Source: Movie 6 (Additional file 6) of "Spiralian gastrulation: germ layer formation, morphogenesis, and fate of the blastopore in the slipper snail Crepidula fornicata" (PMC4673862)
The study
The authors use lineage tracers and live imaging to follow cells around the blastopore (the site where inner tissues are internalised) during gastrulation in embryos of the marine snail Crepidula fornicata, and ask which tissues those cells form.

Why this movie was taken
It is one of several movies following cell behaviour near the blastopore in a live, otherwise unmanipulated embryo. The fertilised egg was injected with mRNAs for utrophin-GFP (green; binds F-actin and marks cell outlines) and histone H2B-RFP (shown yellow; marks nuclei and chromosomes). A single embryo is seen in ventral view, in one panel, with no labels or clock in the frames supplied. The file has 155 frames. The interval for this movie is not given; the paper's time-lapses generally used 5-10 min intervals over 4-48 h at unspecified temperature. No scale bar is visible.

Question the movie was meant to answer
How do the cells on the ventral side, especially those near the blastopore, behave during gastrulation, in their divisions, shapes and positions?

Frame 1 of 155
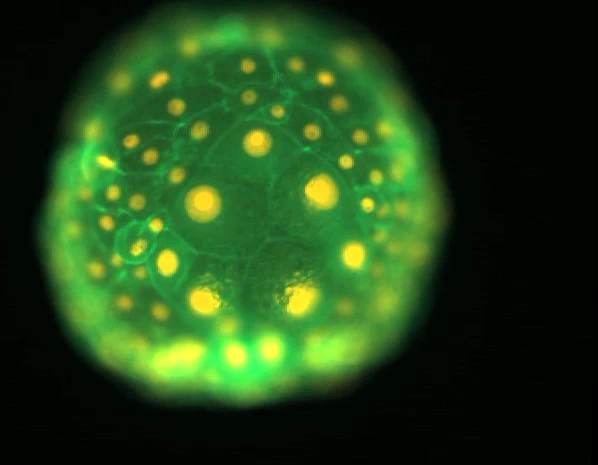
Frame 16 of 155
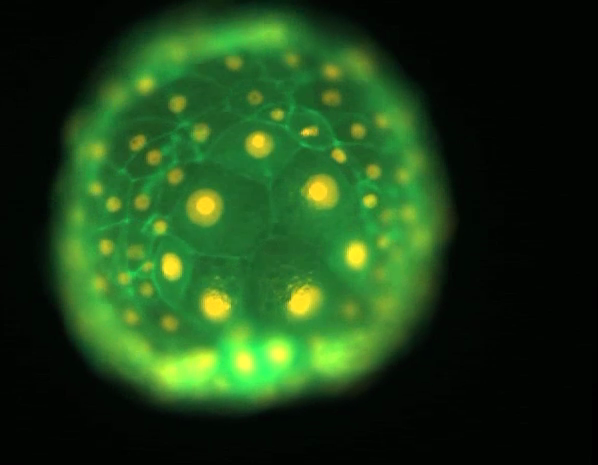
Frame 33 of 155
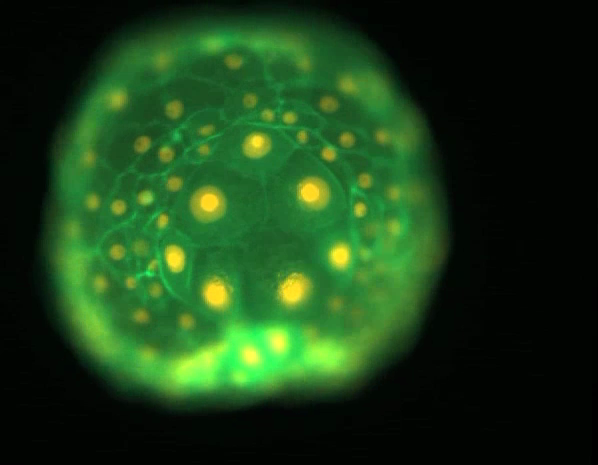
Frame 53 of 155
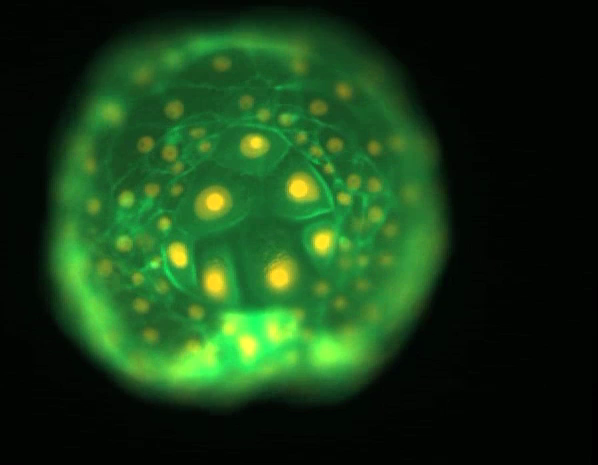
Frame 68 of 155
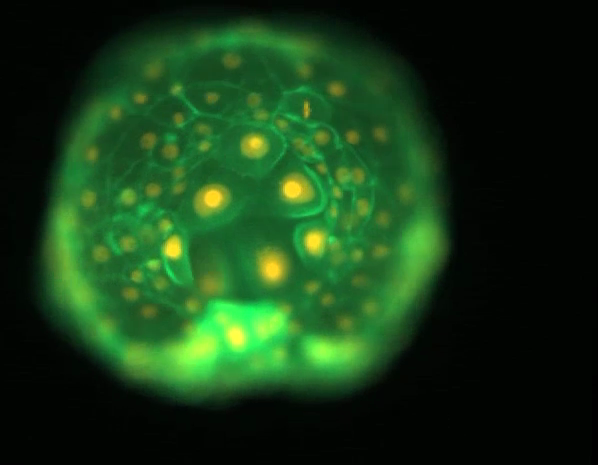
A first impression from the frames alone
Large daughter of an unequal lip division fades beneath the sheet: candidate ingressing cell. Frames: the rounded mitotic cell of frames 1-5 leaves one compact small nucleus at the lip and one broad, pale nucleus. The broad nucleus gets progressively fainter from about 14 to 45 and is barely traceable by about 53, while adjacent small nuclei stay sharp and equally bright. Established: in spiralians some third-quartet micromere descendants near the lip form ectomesoderm and move inside. Inference: this unequal division may separate an internalising cell from a lip cell, so ingression of single cells would run alongside epiboly. Local defocus, neighbours sliding over it, or dilution of H2B-RFP in a swelling nucleus could also explain the fading. No clear mirror-image event is seen, though one may have occurred before frame 1.

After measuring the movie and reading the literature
Snail lip cell splits unequally; nucleus dims, stays
In one slipper snail embryo, a cell beside the closing gastrulation opening divides into a large and a small daughter; the large daughter's nucleus turns broad and pale, but it stays traceable for hours and, after an early dip, dims no faster than half of the six nuclei measured near it, so its fading is not good evidence that the cell sinks inside.

What cannot be tested comes first. The stacks were flattened, so the depth of this cell is unknown; so are its clone and its fate after about frame 90.

At the start of the movie one cell on the left flank of the blastopore, touching the lateral yolky cell, is in mitosis. It splits unequally: by frames 6-9 a large daughter lies on the outer side and a small one is wedged against the yolky cell. This is one division in one embryo, and this part of the first reader's account is right.

The large daughter's nucleus then becomes broad and pale, mostly within about six frames as the chromosomes decondense. Its total red signal is unchanged (13,816 at frame 4; 13,779 at frame 12). The label has spread over a wider nucleus, so this paleness is not evidence of depth.

The later fading is real but weaker than it looked. Between about frames 14 and 45 this nucleus fades most of 45 tracked, to 0.59 against a median of 0.85, though another reaches 0.60; by frames 58-62 it is second lowest. Against the nucleus beside it, relative brightness slips from 0.57 to about 0.5 by frame 20 and is then nearly flat to frame 79. From about frame 20 to 72 it falls to 0.61, and 3 of 6 nearby nuclei fade as much or more, 3 of 6 less. It can be followed to about frame 90, well beyond frame 53. A nucleus that truly leaves view, the posterior yolky one, drops sevenfold in six frames.

The right flank holds one matching broad, dim nucleus, persisting to at least frame 82. Its birth was not recorded, and it too loses brightness relative to its neighbour over frames 14-31. Movie 3 suggests dividing cells in comparable places but has no nuclear label; Movie 7 showed no equivalent at the frames sampled.

For ingression there remain the extra early dimming, a gap to the neighbour narrowing from 33 to about 22 px, and no visible border between them after about frame 25. Partial covering is possible.

The source paper already states that 3a2/3b2 cells ingress collectively, citing this movie. The dividing cell appears unlabelled in its figure, posterior to the marked 3b2 cells, so calling it an ectomesoderm founder is unsupported. The paper finds no ectomesoderm from 2c, a nearby clone.

Conclusion: a real unequal division whose apparent disappearance is mostly label dilution and general loss of red signal (about 65%; bleaching is inferred); early covering remains possible (about 22%).

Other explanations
1. Early ingression, or partial covering by the neighbour, during frames 14-58 (about 22%). FOR: the AGAINST list above. AGAINST: no disappearance, near-flat ratio after frame 20, no apical constriction visible. A shallow position below the sheet cannot be excluded.
2. Local focus change (about 6%). AGAINST: neighbours a few pixels away stay sharp and width does not grow steadily.
3. Slower synthesis or faster loss of H2B-RFP in this cell (about 6%). Could explain the small excess; untested.
4. Dying cell (about 1%). No fragmentation seen before frame 90.
Lineage, inferred from position only: the mother lies posterior to the nuclei the authors mark as 3b2, next to 4c, where their maps place 2c and the edges of 3b and 3c.

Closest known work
Nearest, opened: PMC4673862 (source; read in parts). Same embryo; reports collective ingression of 3a2/3b2 cells. Differs: later, collective, no single unequal division singled out. Left as new: only the description of one unequal lip division with one large pale nucleus.
PMC5603038 (Crepidula first quartet; opened for keyword passages): same species, passages concern other cells.
Not opened, search abstracts only: PMC3724503 (Crepidula 4d lineage): mesoderm from another cell. PMC8491657 (fly neural stem cells): unequal divisions giving sibling nuclei of different size; same kind of nuclear asymmetry, different animal.
No paper describing this division was found in 5 searches.

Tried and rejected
Single-blob tracking of the pale nucleus was captured by the neighbour near frame 50, so a joint two-nucleus fit was used; a first version crashed. Joint-fit values for frames 80-89 are contaminated by the bright 4c nucleus and unused. Integrated ratios (0.45-1.5) are too noisy to use. The green profile between the two nuclei shows no clear peak even early, so it cannot test loss of the border. The two methods disagree on the size of the fade over about frames 14-45: 0.59 versus about 0.69 (92 to 63) for pale and 0.82 (162 to 133) for the neighbour. In frames 92-98 condensed chromatin and a second rounded outline appear where the pale nucleus was. This hints at division in the lip, but confusion with the adjacent lip nucleus, which merges with 4c from about frame 72, prevents a firm identity.

